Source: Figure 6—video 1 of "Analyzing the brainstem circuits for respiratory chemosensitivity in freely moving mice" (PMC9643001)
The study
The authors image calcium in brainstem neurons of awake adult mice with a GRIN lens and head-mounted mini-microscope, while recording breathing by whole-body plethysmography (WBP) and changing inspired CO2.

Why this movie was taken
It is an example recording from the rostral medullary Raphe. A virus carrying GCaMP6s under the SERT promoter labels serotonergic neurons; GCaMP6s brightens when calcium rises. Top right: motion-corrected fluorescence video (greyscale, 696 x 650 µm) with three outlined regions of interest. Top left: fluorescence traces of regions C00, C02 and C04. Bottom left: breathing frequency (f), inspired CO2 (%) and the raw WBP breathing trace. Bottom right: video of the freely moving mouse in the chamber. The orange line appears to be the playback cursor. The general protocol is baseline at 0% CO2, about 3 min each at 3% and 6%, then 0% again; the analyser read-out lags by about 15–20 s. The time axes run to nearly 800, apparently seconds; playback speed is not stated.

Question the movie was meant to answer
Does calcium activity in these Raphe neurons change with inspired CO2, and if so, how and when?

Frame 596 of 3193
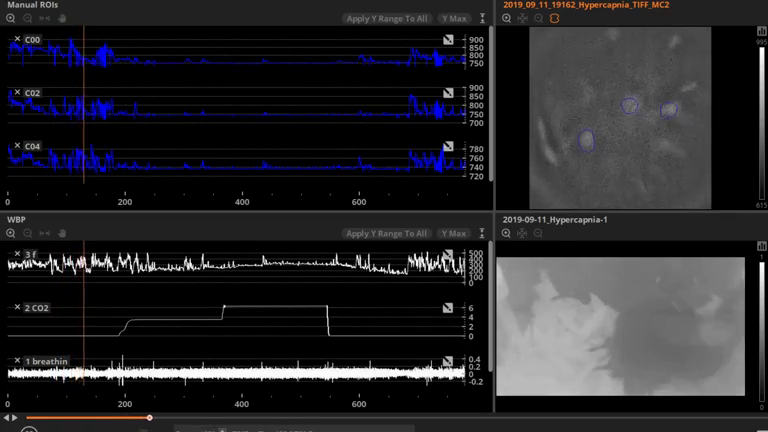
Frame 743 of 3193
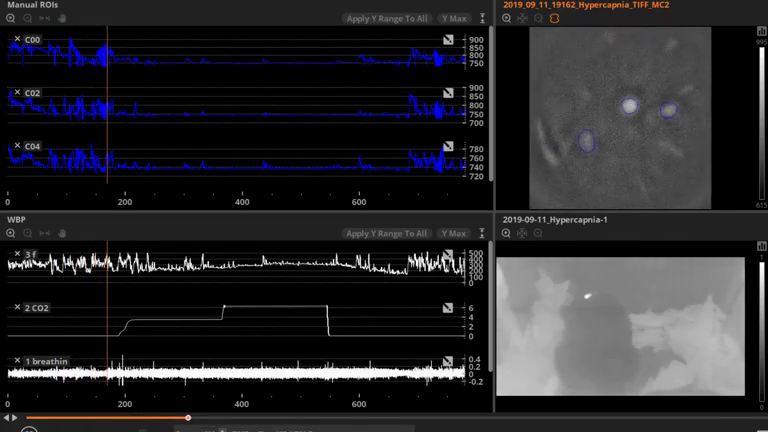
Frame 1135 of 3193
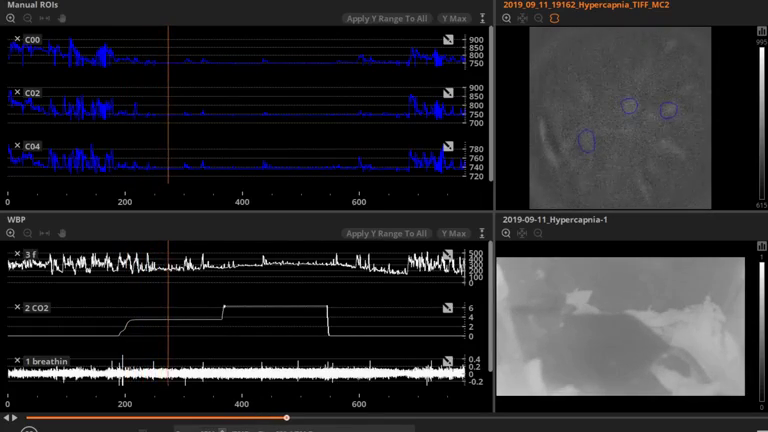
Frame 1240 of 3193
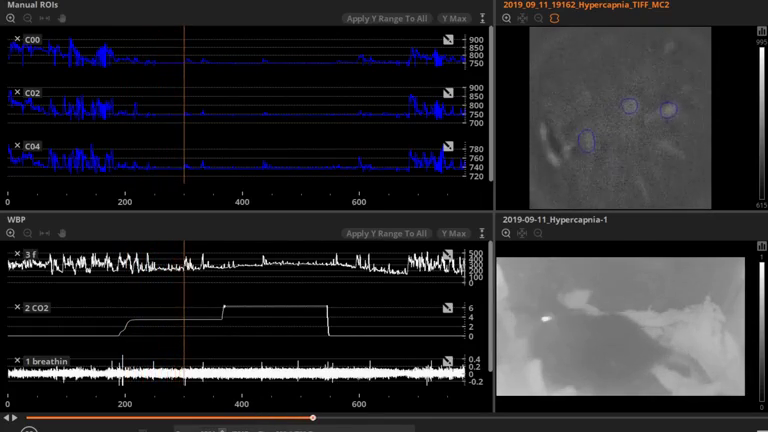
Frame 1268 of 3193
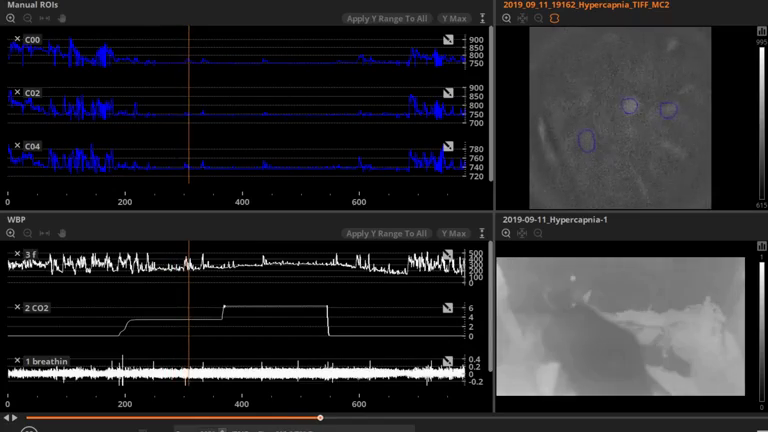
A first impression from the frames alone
Calcium drops within about 10 s of probable CO2 arrival, and stays reduced after movement resumes. Seen: the central cell is bright at about 168 s (frame 743) and all three are faint at about 185 s (frame 805). At about 210 s (frame 895) the mouse has turned with its tail exposed, yet the somata are still faint. Mean calcium at 187-222 s is only about half its earlier level. With the stated 15-20 s analyser lag, gas probably arrived at 170-175 s. Inference: such a prompt fall seems early for slow acidification of deep brain tissue. It could instead come from peripheral chemoreceptors, nasal detection of CO2, or a valve or odour cue that changes attention. A pause at 180-185 s overlaps the start of the drop, so the onset could also be behavioural.

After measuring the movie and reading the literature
Raphe calcium fall starts with a pause
Three serotonin cells in a mouse brainstem dim around the time CO2 arrives, but in two of them the sudden drop resembles what happens when the mouse pauses in clean air, and the paper already plots the longer dimming as CO2 inhibition.

First, what could not be tested: there is no sham gas switch, no CO2 measurement inside the chamber and only one switch in one mouse. Causes are therefore inferred.

What is seen is solid. All three outlined Raphe cells dim between 177 and 184 s, with C02 and C04 reaching their floor and frame shifts of at most 3 pixels. Earlier spiky dips are different: there the cells slide out of their outlines. From 187 to 222 s the cells average 0.25-0.29 of their earlier level although the mouse moves about as much, a larger loss than the 'half' first reported.

The sudden drop coincides with the animal stopping and breathing slowing to 222 per minute. In clean air from 56 s on, C02 reached its floor in 4 of 5 pauses and C04 in 5 of 5. In reverse, all 4 other fast falls of C02 and 6 of 7 of C04 came with stillness. The behavioural reading, which the first reader also offered, is therefore the better one for these two cells. It fails for C00, which does not follow motion (correlation 0.03) and has no clean matching fall. It also fails in the first 56 s, when a mostly still mouse has bright cells; counting those two runs the scores are 4/7, 5/7 and 2/7.

A route faster than brain acidification is not required, but not excluded. The analyser samples the inflow. Calculated chamber CO2 at 180 s is 0-0.6% depending on assumed lag and mixing. A faint cue at the snout could still have caused the pause.

The lasting loss is not just the pause. After two baseline pauses the next bout restored C02 by 81 and 67 units, against 22 after the 180 s pause, though that bout was weaker than most. Growing CO2 inhibition fits, deepening to 0.03-0.10 of matched baseline by 222-252 s. Against a pure CO2 effect, C00 was equally dim in air at 120-150 s, and activity returns with movement about 150 s after CO2 ends.

The onset does not generalise. Eight of ten inhibited Raphe traces are from this session and both mouse-5 traces burst after 3% begins; neither inhibited RTN cell in the Figure 3 movie falls promptly.

The paper already plots the fall and its persistence in Figure 6 and calls it CO2 inhibition; Figure 8 offers a GABA-cell mechanism. What remains is a caution: the sharp edge in this one recording should not be read as a response latency.

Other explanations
Nasal CO2, valve or odour cue that makes the mouse pause (about 20%). FOR: the pause comes 5-10 s after lag-corrected inflow arrival; a plume at the snout could exceed the chamber mean; C00's drop has no clean match in air; C02 and C04 respond weakly to the next bout. AGAINST: similar pauses occur in air; one trial, no sham. Not excluded.

Peripheral chemoreceptors (about 7%). FOR: fast enough in principle; up to about 0.6% CO2 at 180 s in the fastest-mixing case. AGAINST: breathing slows at 180-187 s and the WBP envelope does not grow.

Direct central acidification at onset (about 5%). AGAINST: too little CO2 by 177-180 s in every case calculated (0-0.36% at 177 s). Plausible after about 190 s.

Change of state alone for the lasting part, from grooming/active wake to quiescence (about 35%). FOR: activity returns with movement, not with CO2 removal; slow regular breathing at 640-680 s; C00 as low in air at 120-150 s. AGAINST: motion at 187-222 s equals baseline (4.55 against 4.81). Motion energy cannot tell grooming from other movement.

Motion-correction or focus artefact (<5%): shifts 0-3 px, all three cells fall.

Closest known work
PMC9643001 (opened) is the nearest: the same recording, with the drop and persistence plotted and named CO2 inhibition. Left as new: only the pause comparison, the motion-matched ratios and the chamber-filling estimate, all from one session.

PMC9280690 (opened): 91 medullary 5-HT neurons in slice, 48 excited by CO2 and 43 insensitive. Same: mixed responses. Differs: slice, no inhibited class in the passages read.

PMC7265411 (opened): dorsal raphe Sert neurons and arousal to 10% CO2 (about 17 s latency in controls). Same: serotonin, CO2 and state. Differs: other nucleus; no medullary calcium recording in the passages read. It cites Veasey 1995 on caudal raphe cells and motor activity, not opened, a lead only.

Iceman 2014 and Nattie 1993 are cited by the source, not opened.

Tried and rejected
First extraction used a wrong display scale and clock, redone; a check ran out of memory. Automatic CO2 reading in the Figure 3 movie failed, so about 80 s is read from the frame. Leaky motion models fit poorly. Resampling p-values ignore autocorrelation and are not used. Tracking takes a local maximum, which raises values slightly; fixed outlines agree. Dropped from my first version: the claim that the pause explains all three cells; C00 fails the test. Pause counts depend on threshold: at motion <2, C00 reaches <=20 in only 1 of 11 baseline runs. Literature searches found no closer open paper.

